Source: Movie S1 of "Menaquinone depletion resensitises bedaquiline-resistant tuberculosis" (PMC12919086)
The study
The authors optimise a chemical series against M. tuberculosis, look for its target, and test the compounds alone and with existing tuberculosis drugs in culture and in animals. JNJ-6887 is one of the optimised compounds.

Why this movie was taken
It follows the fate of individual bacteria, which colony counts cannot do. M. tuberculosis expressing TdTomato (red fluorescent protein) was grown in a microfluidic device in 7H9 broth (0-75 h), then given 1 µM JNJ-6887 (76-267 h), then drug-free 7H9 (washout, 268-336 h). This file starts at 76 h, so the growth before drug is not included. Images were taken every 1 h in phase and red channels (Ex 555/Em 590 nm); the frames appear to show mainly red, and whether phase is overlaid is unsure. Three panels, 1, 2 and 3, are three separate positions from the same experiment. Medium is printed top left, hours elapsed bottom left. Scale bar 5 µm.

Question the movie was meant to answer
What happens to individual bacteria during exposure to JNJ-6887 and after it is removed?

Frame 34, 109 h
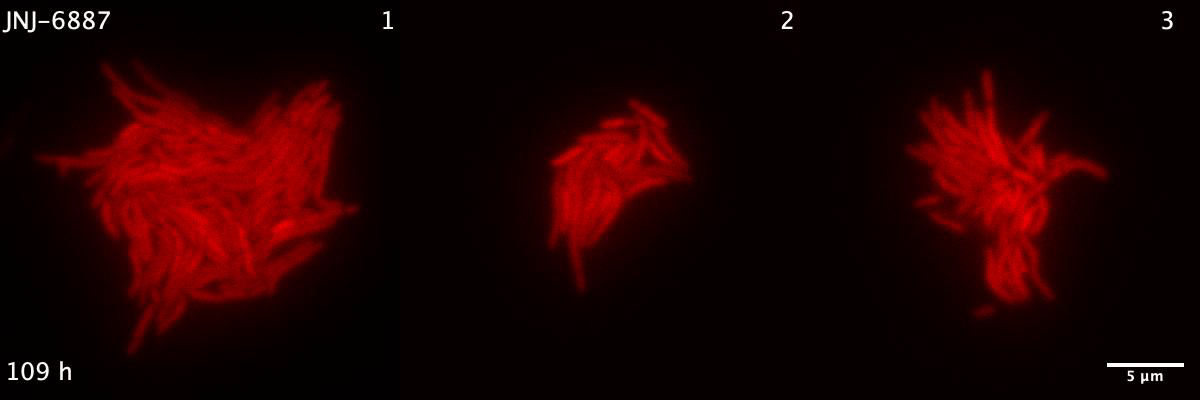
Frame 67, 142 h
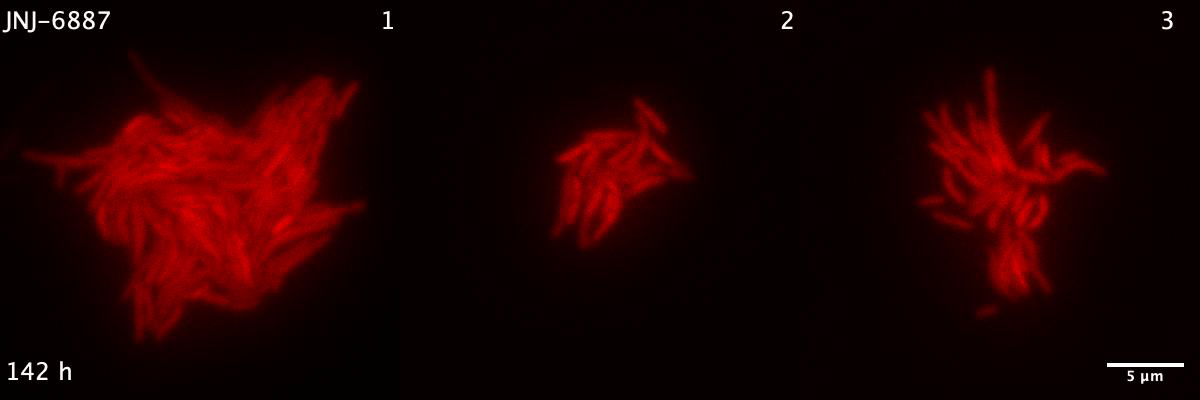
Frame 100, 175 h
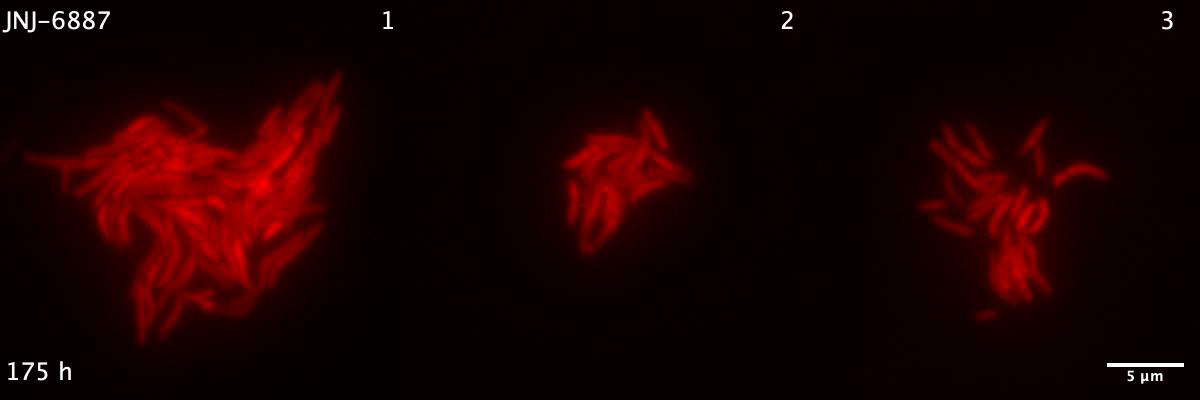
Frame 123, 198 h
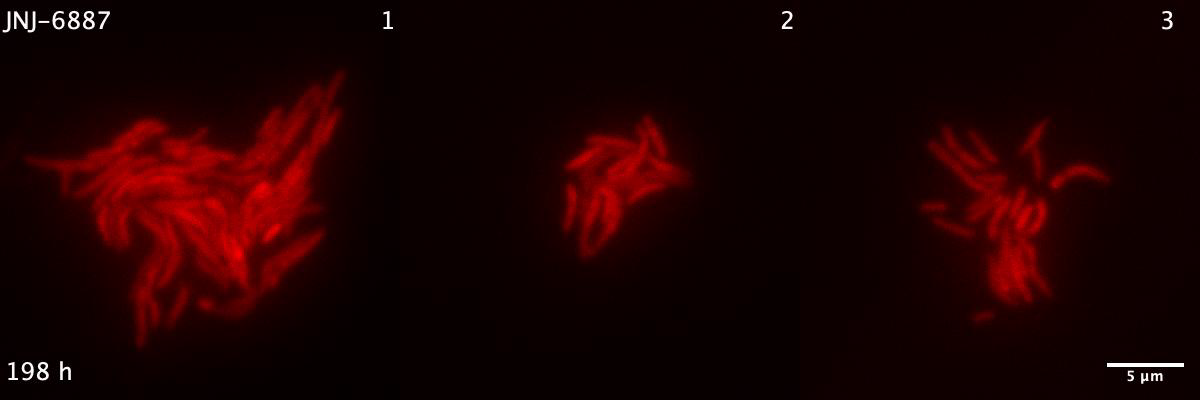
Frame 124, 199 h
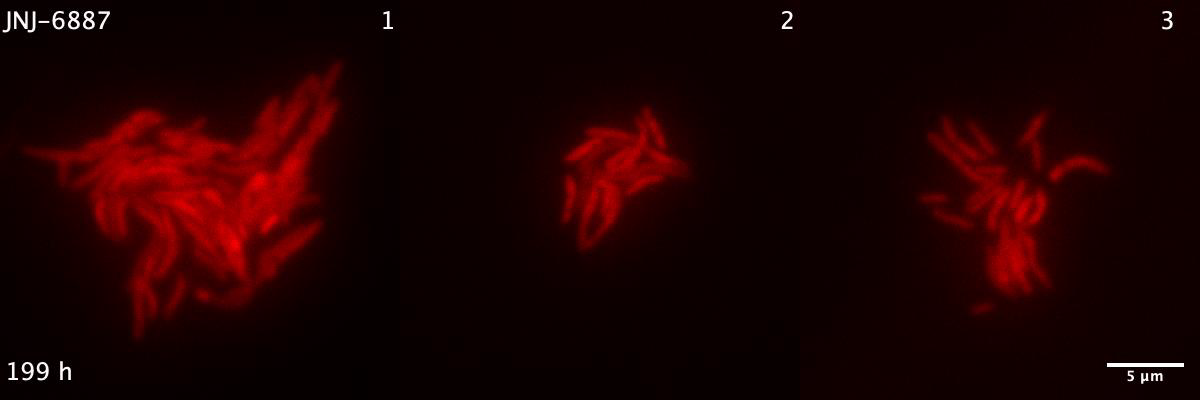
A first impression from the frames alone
Some losses cluster at the same hours in separate colonies, and two clusters accompany a focus slip or jolt. Seen or recorded: all three colonies lose cells at 106-109 h and again by about 243 h; colonies 1 and 2 lose cells near 194 h; colonies 1 and 3 at 202 h and at 293-294 h. The positions jump together at 293 h just before three rods go. Focus also slips at 199 h, just before a band of colony 1 vanishes at 199-200 h. Inference: JNJ-6887 may make the envelope fragile over days, while a small pressure, flow or stage disturbance triggers the final failure. Loss times would then partly report the device rather than intrinsic cell differences. Chance coincidence and detachment remain possible, because the times were noted without a complete event count.

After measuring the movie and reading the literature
Shared cell-loss hours fit chance, with caveats
In three drug-treated colonies of tuberculosis bacteria, 63 sudden cell losses coincide between colonies about as often as chance predicts; losses followed three of five large image jumps, against about two expected, so a link to jolts is not shown, though two of the jumps look suggestive.

The question is whether bacteria treated with a MenG inhibitor vanish at their own times, or whether device disturbances set the moment for several colonies at once. The direct tests (pump log, untreated cells, deliberate pulses) are unavailable, so cause is untested; only timing in three colonies of one movie can be judged.

The losses are real. An automatic search found 63 abrupt, lasting, rod-sized disappearances in hours 79-334, and overlays show clean rods vanishing. Five of six claimed clusters hold. The sixth fails: colony 3 lost nothing near 243 h. The jumps at 199 and 293 h are real and shared by all positions.

Coincidence between colonies is near chance. After shifting each colony's whole train of losses, 8.3 burst pairs within an hour were expected and 8 seen. Single-loss pairs lean upward (18 against 12.7, p=0.085; a looser set gave p=0.03-0.04 at one lag). Counts are close to Poisson. The test reliably finds six planted shared pulses, four in 70% of trials, two never, so one or two real pulses could hide.

Jumps do not reliably predict losses. Three of five scorable jumps were followed by a loss within an hour; two were expected by chance. They carried 5 of the 63 losses against about 2.7 expected (p=0.13; rate ratio 1.96, interval 0.61-4.83). The 190 and 312 h jumps had none within three hours.

The evidence against my reading is in the two jumps the first reader chose. After 199 and 293 h there were 7 losses within hours 0-3 against 1.75 expected (p=0.004), in colonies 1 and 3 both times. Because these jumps were picked after seeing the losses, this p-value overstates the case; all five jumps give p=0.09-0.19. Still, 293 h is a lasting shift, unlike most large jumps, which reverse next frame. Slight unusual movement between patches occurred at 144, 293 and 312 h, but in colonies that lost no cells within three hours.

In colony 1, 21 of 28 loss sites remain distinctly dark at 336 h, against 0.9% of placebo sites. This favours leaked contents with bodies left in place over washing away (inference). It was not seen in colonies 2 and 3, where glare dominates.

The paper shows colony 1 in Fig. 1c and, by its legend, plots intact fraction for 29 positions in Fig. S1, a graph I could not display. Scoring those positions at 199 and 293 h would decide the matter.

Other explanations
1. Disturbance triggers lysis of weakened cells. For: 7 losses against 1.75 after 199 and 293 h (post hoc), rate ratio 1.96 over five jumps. Against: all five jumps p=0.09-0.19 for losses in the windows tried, 3 of 5 followed against 2 expected, no loss within 3 h of 190 or 312 h. Mechanism untested. About 15%.
2. Detachment by flow. For: one-frame disappearance. Against, in colony 1: 21 of 28 loss sites stay dark and rod-shaped. A bare footprint in a fluorescent film could mimic this, though sites lost at 98 and 145 h, before the background rose, are dark too. About 10% in colony 1; undecided in colonies 2 and 3.
3. Focus slips create false losses. Against: drops persist in multi-frame medians and traces step down and stay down. Under 5%.
4. Shared slow onset of killing after drug: first strict losses at 98, 102 and 108 h in colonies 1, 2 and 3. May explain the 106-109 h cluster without a jolt (inference); compatible with the best explanation.

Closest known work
Nearest opened: PMC12919086 (source; text passages and Fig. 1): same cells; reports killing and intact fraction, not loss-time coincidence in passages read. What is left is only a null timing test on one movie.
PMC8433163 (passages opened): M. smegmatis drug imaging in a microfluidic device; mentions focus difficulty and that faster flow raises shear; no disturbance-triggered loss in passages read.
PMC10776010 (passages opened): mycobacterial surface stiffness and survival; says mechanical collapse culminates in lysis; no MenG inhibitor, no flow jolt in passages read.
PMC5312080 (passages opened): MenG inhibitor DG70 is bactericidal; word searches returned no single-cell lysis imaging.
PMC10336097 (search entry only, not opened): lysis after wall-synthesis perturbation in Bacillus subtilis.

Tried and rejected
My first draft said most jumps are not followed by losses and that only colony 1 lost cells after 199 h; both were wrong and are corrected (3 of 5 jumps; colony 3 lost one at 202 h). A rate ratio of 1.63 wrongly counted 335-336 h as scored and was recomputed. The displacement and planted-jump results of a check used slightly different windows; jump power was rerun with five jumps. Panel-wide focus index and frame differences could not score losses. The loose-set p=0.03-0.04 was not taken as a finding because many lags and sets were tried. Touching rods lost together count as one loss. Ghost contrast failed in colonies 2 and 3. The first relative-movement run failed on a software error and was rerun.

